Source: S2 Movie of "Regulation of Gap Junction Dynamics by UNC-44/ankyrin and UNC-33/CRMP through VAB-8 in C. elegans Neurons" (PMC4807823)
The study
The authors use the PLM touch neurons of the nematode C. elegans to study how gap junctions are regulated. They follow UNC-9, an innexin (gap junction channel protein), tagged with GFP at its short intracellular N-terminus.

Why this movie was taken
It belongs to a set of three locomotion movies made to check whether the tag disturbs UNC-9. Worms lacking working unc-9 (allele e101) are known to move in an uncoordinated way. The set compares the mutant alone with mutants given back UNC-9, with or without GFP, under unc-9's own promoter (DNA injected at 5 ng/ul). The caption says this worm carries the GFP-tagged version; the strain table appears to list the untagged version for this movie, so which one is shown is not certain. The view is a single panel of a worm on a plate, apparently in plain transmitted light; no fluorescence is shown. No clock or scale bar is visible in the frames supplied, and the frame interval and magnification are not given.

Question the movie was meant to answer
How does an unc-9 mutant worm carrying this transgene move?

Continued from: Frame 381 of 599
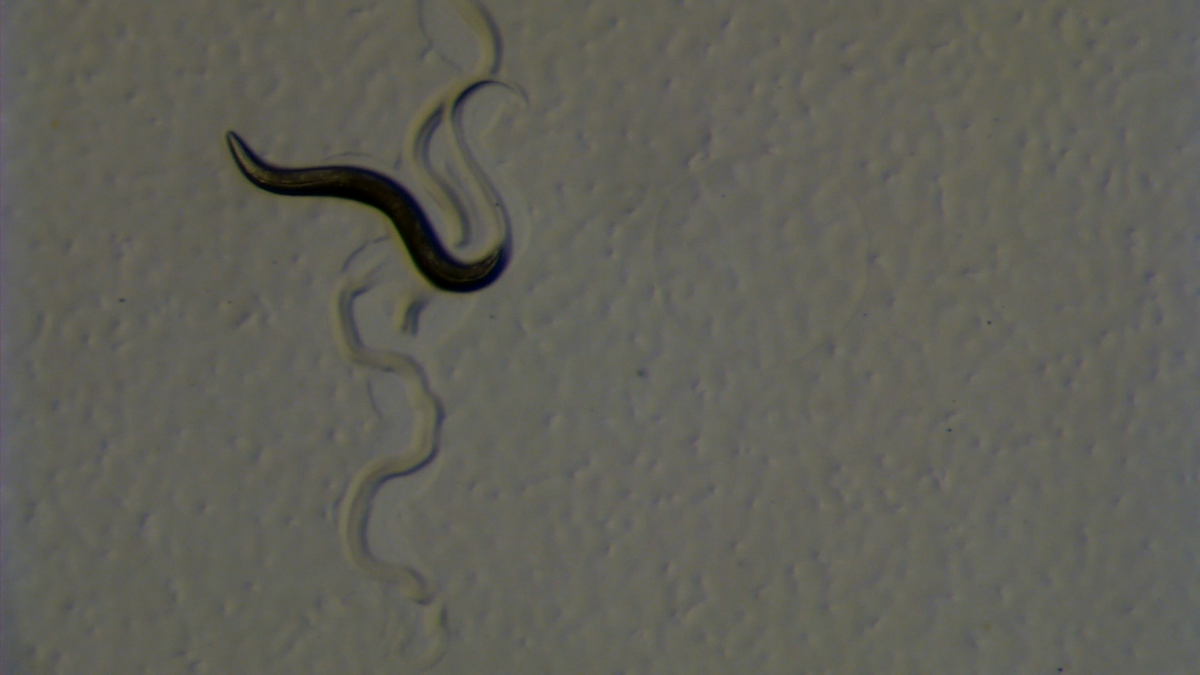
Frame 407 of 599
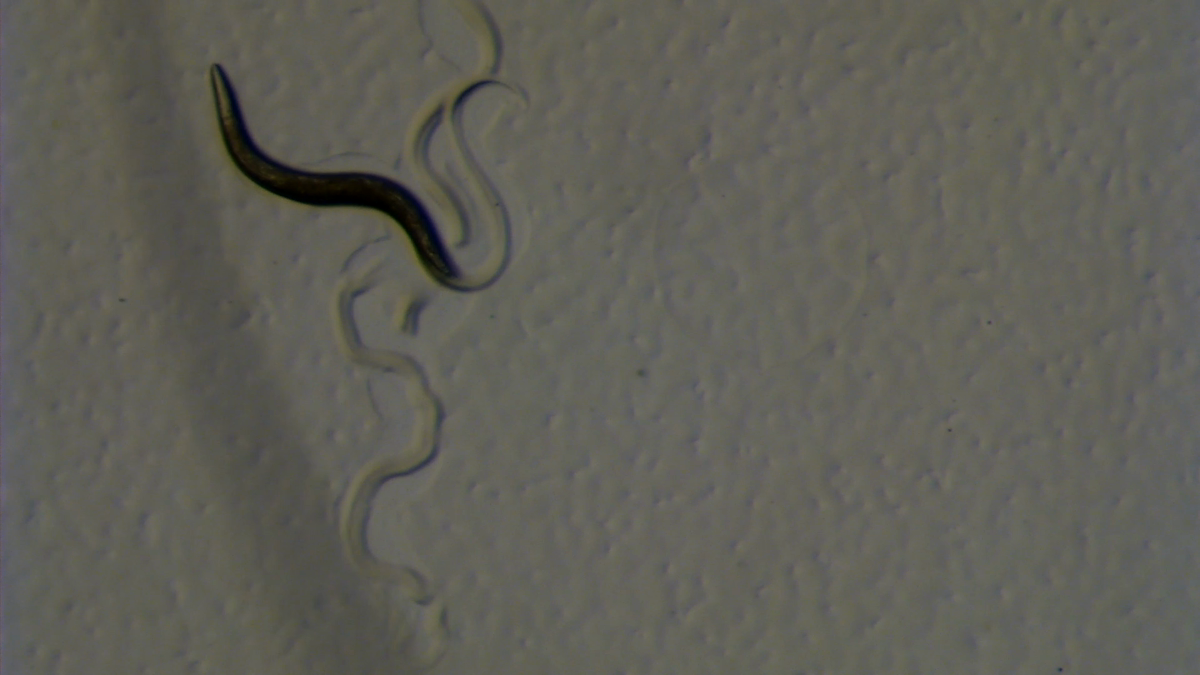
The worm continues crawling forward, with AVB-to-B-type drive probably still dominant, but it slows in the last few frames. It advances about a fifth of its length. The head first flexes a little more toward the U's inner side, then straightens as it extends, and the sharp flexure behind it matures into a broad anterior bend. Muscle contraction on that side has therefore spread from the head and neck into the anterior body; a clear counter-swing has not begun.

The old U bend now runs out through the tail, which straightens as it slides out and leaves a clean, empty groove. The shoulder ahead of it stays almost fixed on the agar, with only slight sideways drift, so traction remains good. The wave thus clears the whole body without the tail locking or kinking, consistent with working UNC-9.

A broad out-of-focus shadow, probably the probe returning, nears the head without visible contact. The slowing comes at about the time it appears, but the worm does not back, so no clear touch response has begun.

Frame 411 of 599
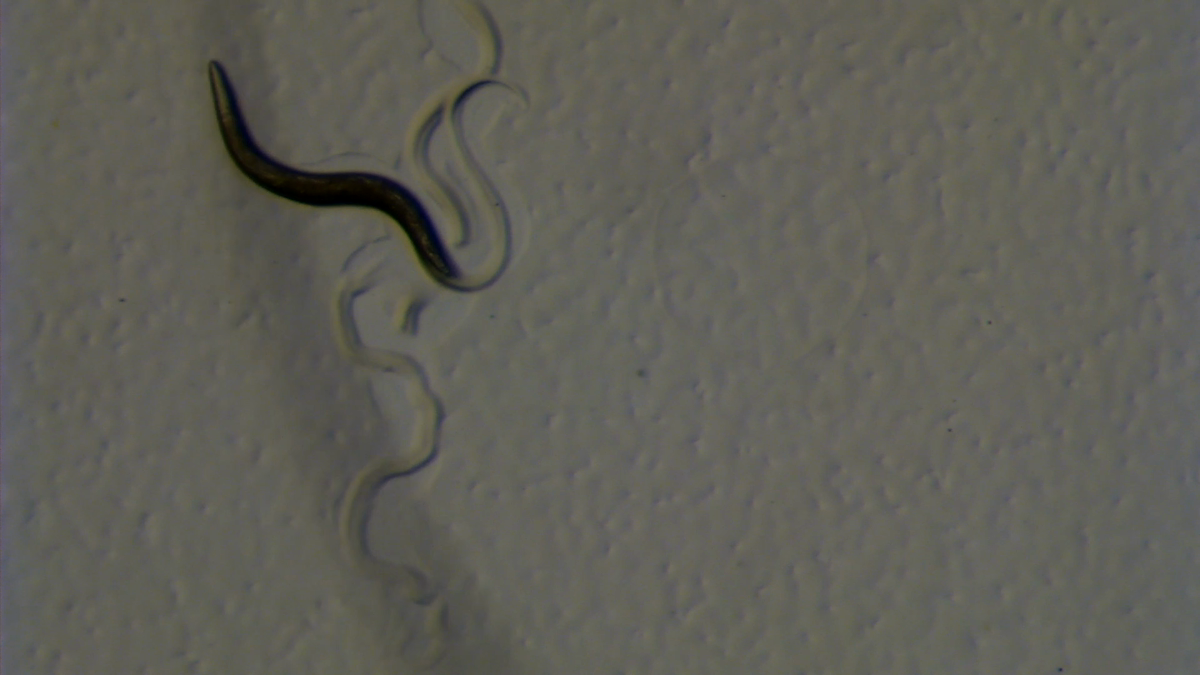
The worm has nearly stopped. The head tip still creeps forward by about 1% of a body length, roughly a third of what its earlier pace would give, while the tail stays put in its groove and the body no longer slides through its bends. AVB-to-B-type drive has therefore probably fallen. The same broad anterior bend and midbody shoulder hold their places, as expected when no new half-wave is being started.

The probe's shadow now sweeps over the head and anterior body but stays broad and blurred, so the probe is probably still well out of the worm's plane. The body shows no dent, flinch or backing. In other work, the MEC-4 channels in ALM and AVM open when the skin is indented, so gentle touch is an unlikely cause of the slowing. Air movement or vibration from the probe, or a spontaneous pause, is possible. The stop also says nothing against UNC-9, because the posture stays smooth.

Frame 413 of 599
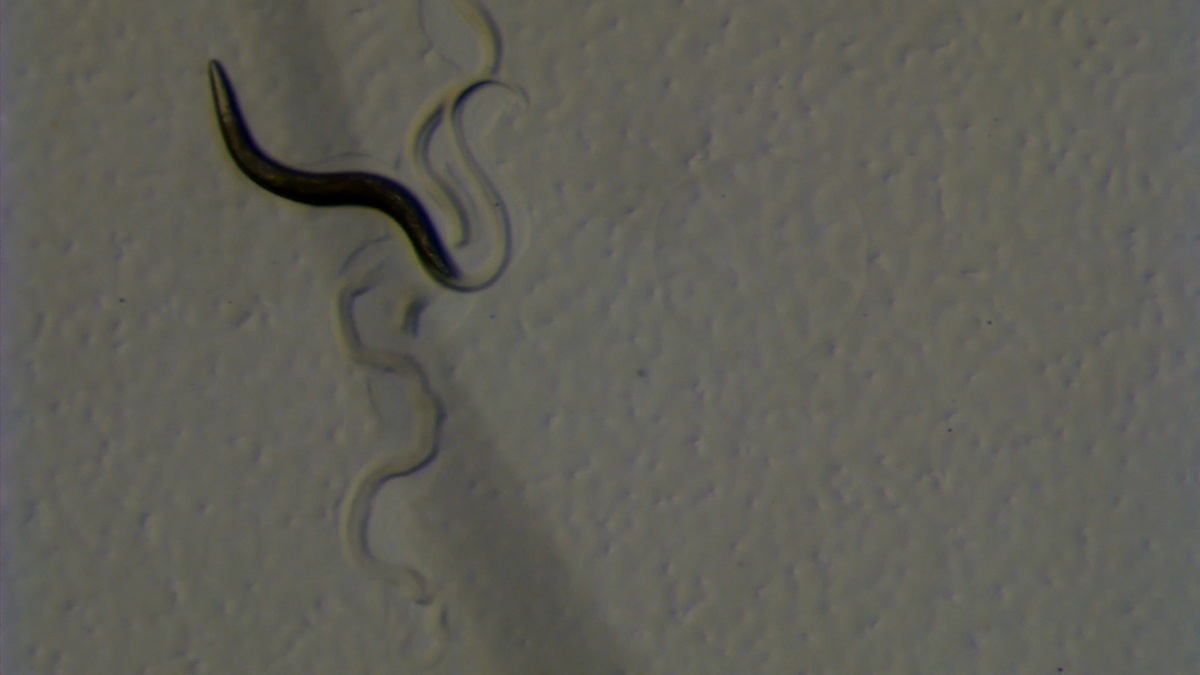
The worm stands still: the head tip, anterior bend, midbody shoulder and tail all keep their places, although even two frames at its earlier pace would have moved the head visibly forward. The pause is therefore now complete from head to tail, with AVB-to-B-type drive low, and no new tail bend shows a switch to AVA-driven backing.

The probe's blurred shadow slides tailward, from the head and anterior body to the midbody, but the skin shows no dent and the muscles no flinch. The touch neurons have therefore probably not been engaged. The passing dimness is also an unlikely cause of the pause: in other work, light avoidance through LITE-1 is triggered by bright short-wavelength light, not by a shadow.

Where contact falls will matter. In other work, anterior touch drives backing through ALM and AVM, whereas posterior touch excites PLM and speeds forward crawling. Neither response can be judged yet.

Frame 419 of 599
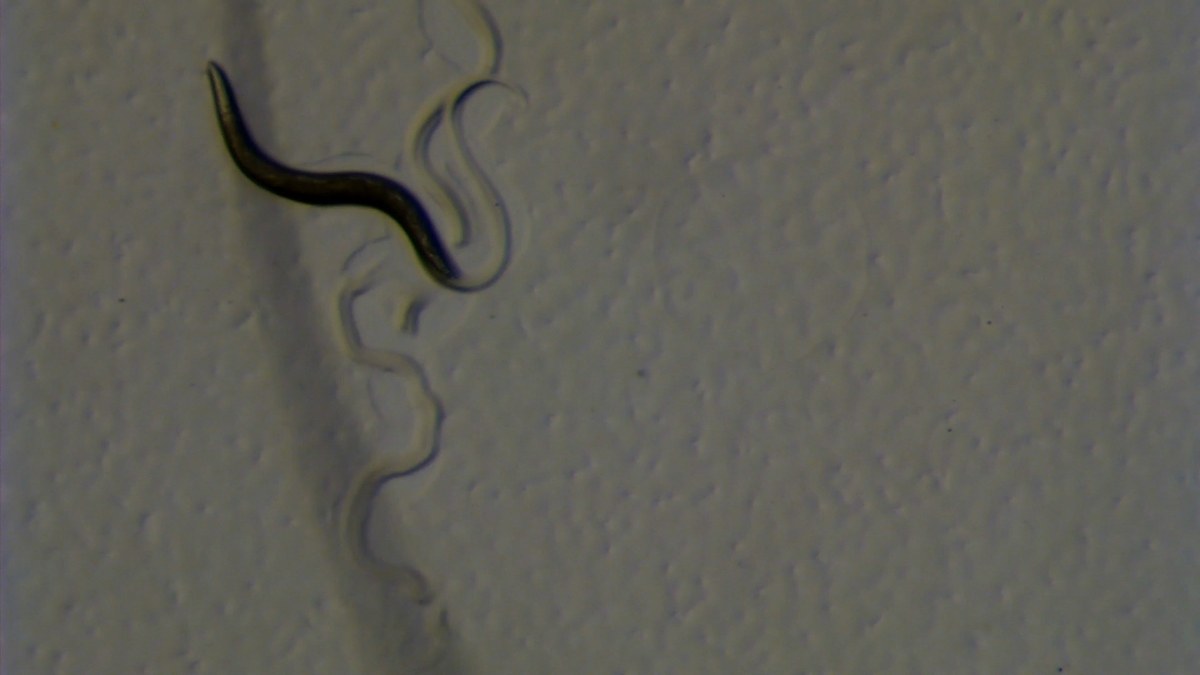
The worm stays paused. At its earlier pace, it should have advanced about a twentieth of its length, yet the tail stays at the same point in its groove and the head tip, if anything, sags back very slightly.

The body keeps its anterior bend and midbody shoulder without going limp or kinking. Sustained muscle tone probably helps hold this posture, though the groove and surface film would also resist straightening. In other work, brief pauses can occur when neither forward nor backward command dominates, and no new tail bend shows a switch to AVA.

The probe's shadow returns to the anterior body and sharpens, so the probe is probably descending. No skin dent is visible, so gentle touch is unlikely to have caused the pause. It may be spontaneous; vibration or air movement from the probe is another possibility.

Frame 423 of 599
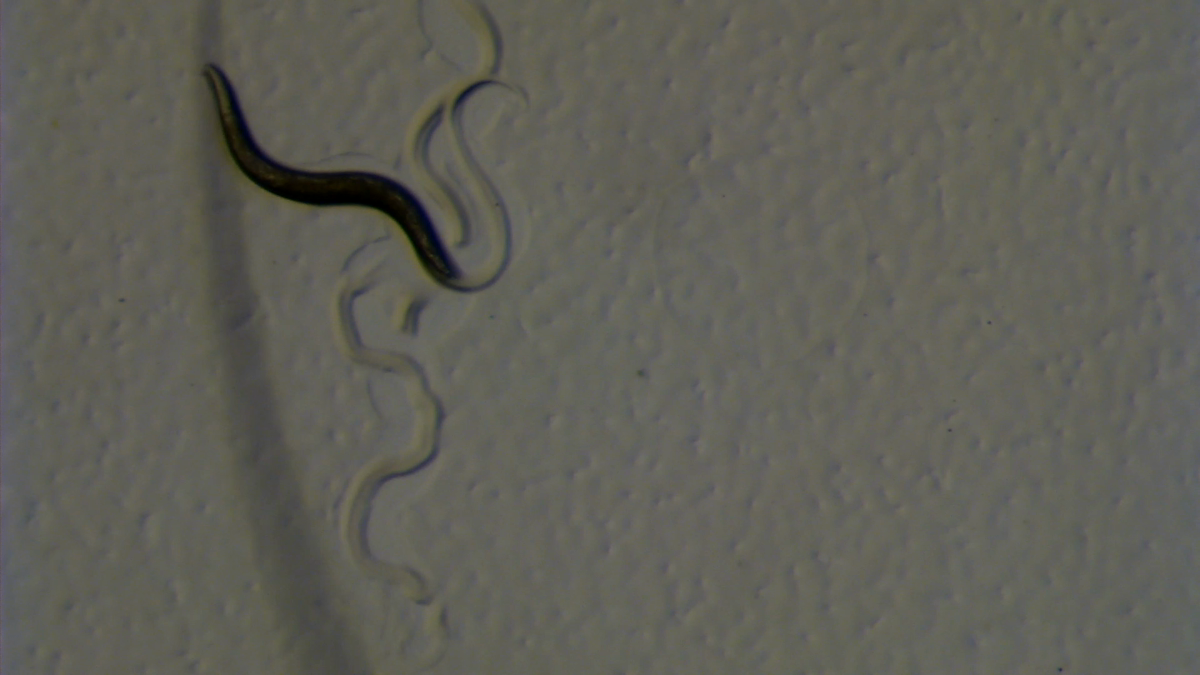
The worm's body remains paused, but its head has begun to bend again. The tail stays at the same point in its groove and the midbody shoulder holds still. Meanwhile the nose tip tilts slightly away from the inner side of the anterior bend, mostly in the last two frames.

This could be the start of the delayed counter-swing, or a small foraging movement. In other work, head motor neurons such as RMD and SMD can move the head while the body stands still, so AVB-to-B-type drive need not have resumed.

The probe's shadow narrows and shifts toward the nose, so the probe is probably still descending, but it remains blurred and no skin dent is visible. I cannot exclude a withdrawal from light nose contact sensed by ASH, FLP or OLQ, but nothing shows contact, and no tail bend signals AVA-driven backing.

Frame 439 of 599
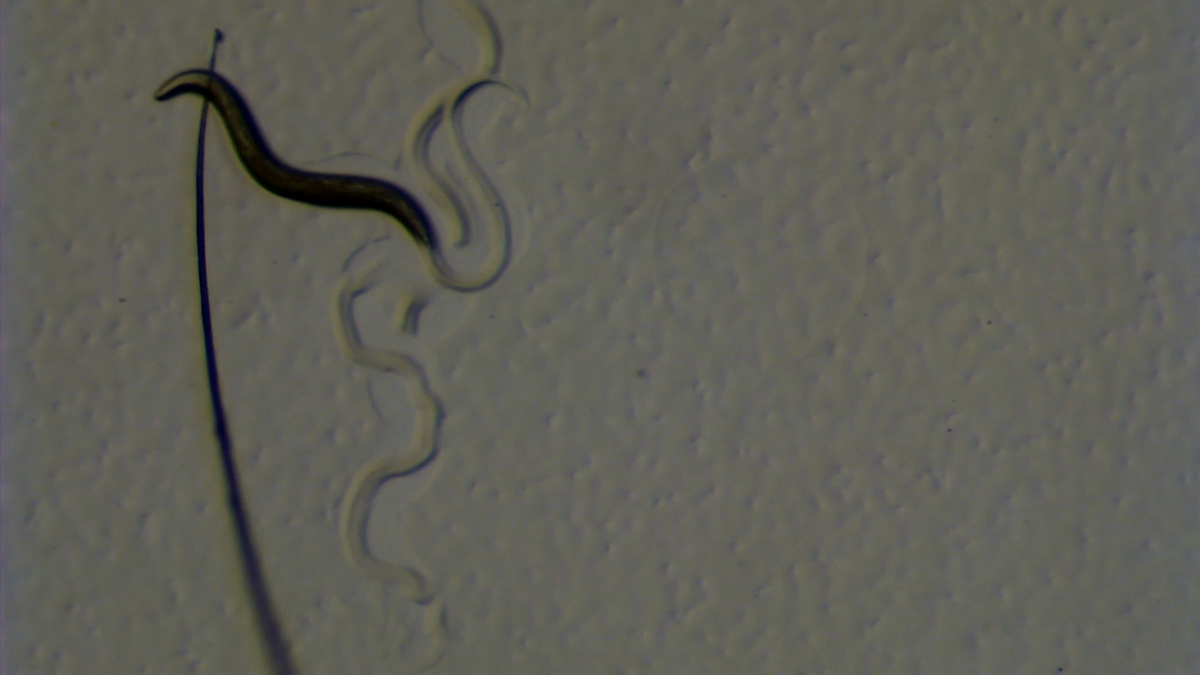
The worm ends its brief pause and resumes forward crawling, so AVB-to-B-type drive has probably recovered. The nose tilt seen earlier grows steadily into a full head curl away from the inner side of the anterior bend, which makes it the start of the delayed counter-swing rather than a withdrawal from nose contact. The head bends first, and then the tail slides out of its groove, most clearly late in the interval, for a total advance of about an eighth of a body length. The anterior bend and midbody shoulder stay nearly fixed on the agar, so traction is good and the wave again passes tailward without a kink.

The probe comes into sharp focus and now lies across the worm just behind the head, within the anterior touch field, probably in contact. ALM and AVM could be signaling, but the tail is still following the head and no AVA-driven backing has begun. The curl preceded this crossing, so it is not a touch response, and the contact is too recent to judge one.

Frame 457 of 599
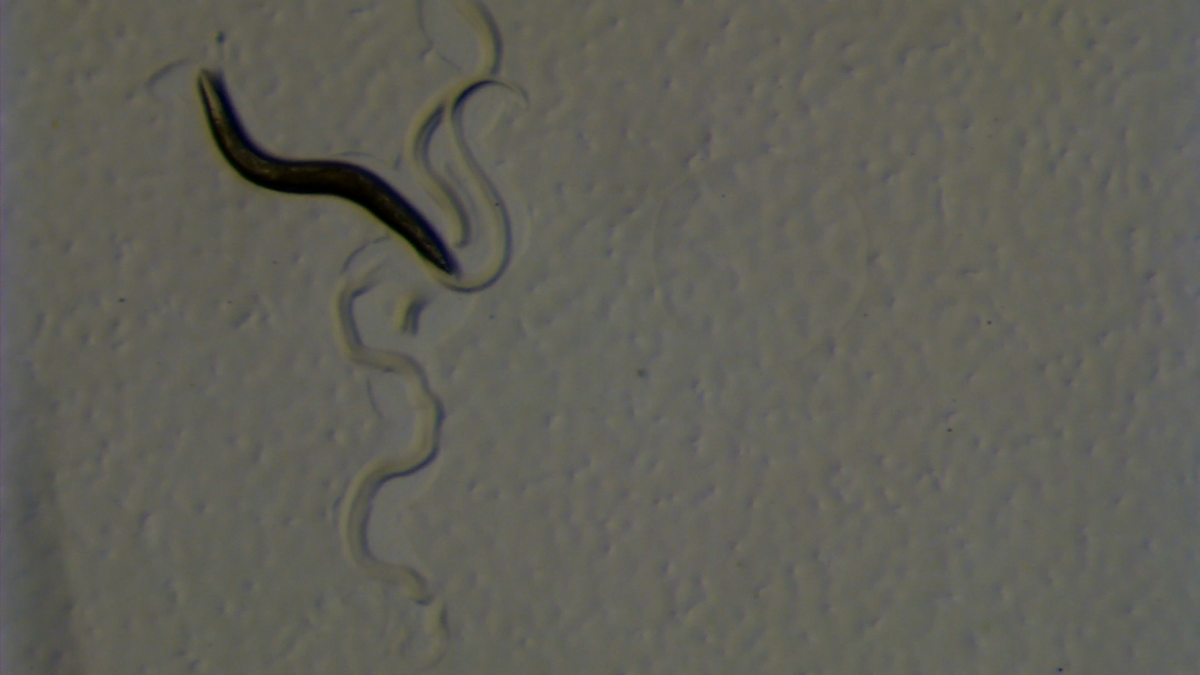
The worm switches from forward crawling to backing straight after this new touch. While the probe still lies across it, the head begins to uncurl. Within a few frames of the probe lifting away, the tail starts sliding back into the groove it had just left, and the worm retreats by about a tenth of its length, leaving an empty groove where its head had been. The close timing makes the earlier suspected contact very likely a real stimulus. It fits ALM/AVM, perhaps with FLP, shifting drive from AVB to AVA and the A-type motor neurons.

The half-made head curl is abandoned, and no new swing replaces it, consistent with the tyramine effect noted earlier. The tail straightens while the midbody bends shift headward along the body, so the wave has reversed direction. These bends also drift headward on the agar and the anterior body slips sideways, so grip is weaker than in the first reversal.

The body reverses without a kink, a second sign that the touch-to-backing pathway works here. How long backing lasts cannot yet be judged.

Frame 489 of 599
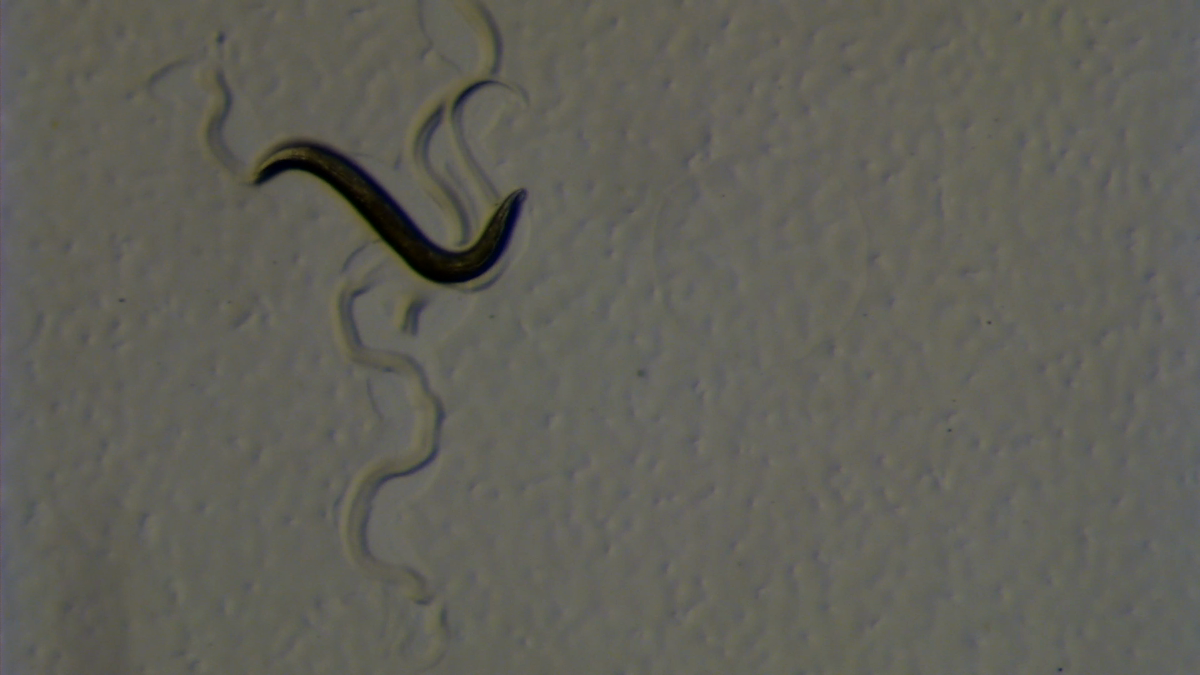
The worm sustains the second reversal, probably with AVA still driving the A-type motor neurons. It retreats by about another third of its length without a visible pause, although the probe is no longer touching it.

The straightened tail now curls into a strong new bend, initially along the old U groove. It then straightens and leaves the groove on its outer side, so the groove may guide the tail but does not dictate its path. This bend stays nearly fixed on the agar as the body slides back through it. The midbody shoulder still drifts headward, so the weak grip noted earlier has improved at the rear but not in the anterior body.

The head straightens as the anterior bend runs out, then curves the opposite way as the shoulder reaches it. This single change fits the arriving wave, with no rapid swinging. A second tail-to-head wave without kinking again fits working UNC-9, though the tag question still depends on which transgene this is.

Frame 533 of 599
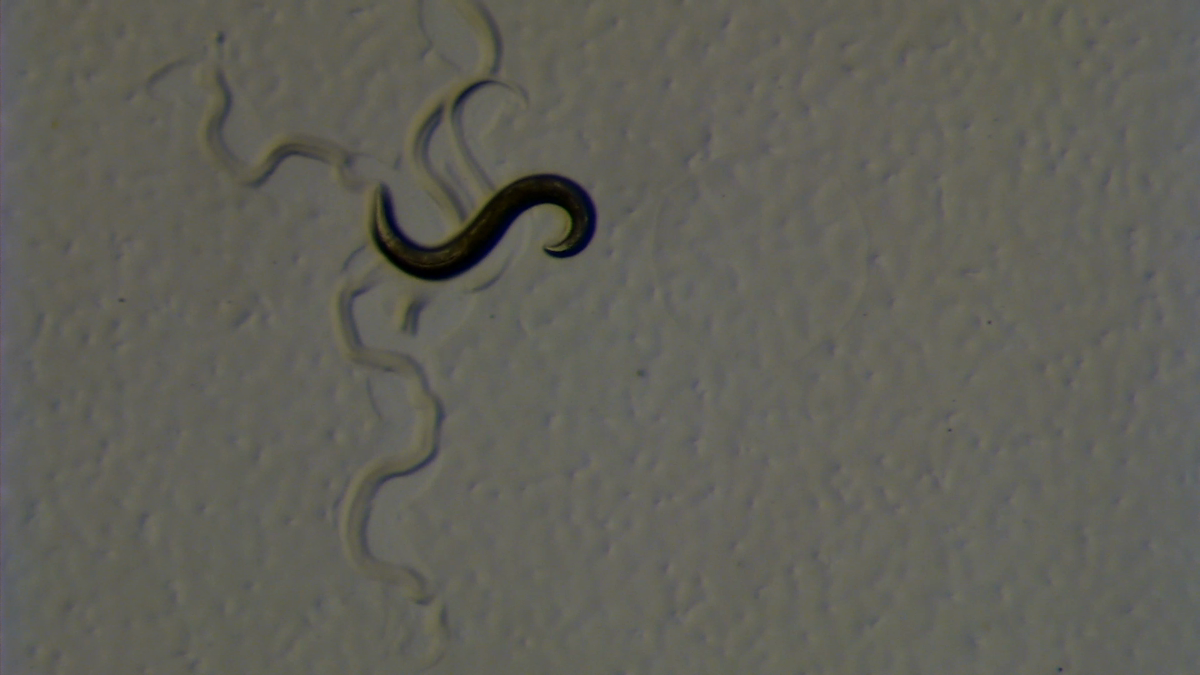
The worm prolongs its second reversal, so AVA drive to the A-type motor neurons has probably stayed on. It backs by roughly 40% of its length with no probe contact and no obvious pause.

The tail starts the next half-wave by bending away from the midbody curve, and this grows into a smooth hook of about a half-circle, deeper than the first reversal's tail bend. In other work, A-type neurons can themselves generate rhythmic backward bending, so local rhythm may set up each new tail curl. Strong posterior drive could explain the depth, as could weak inhibition of the opposing muscles.

The midbody bend drifts only slightly headward on the agar, so anterior grip has improved. The head straightens as the old shoulder runs out, then curves as the midbody bend reaches it, stepping a little off its track without rapid swinging. Propagation past the deep tail bend argues against a kink and further supports working UNC-9; no escape turn has begun.

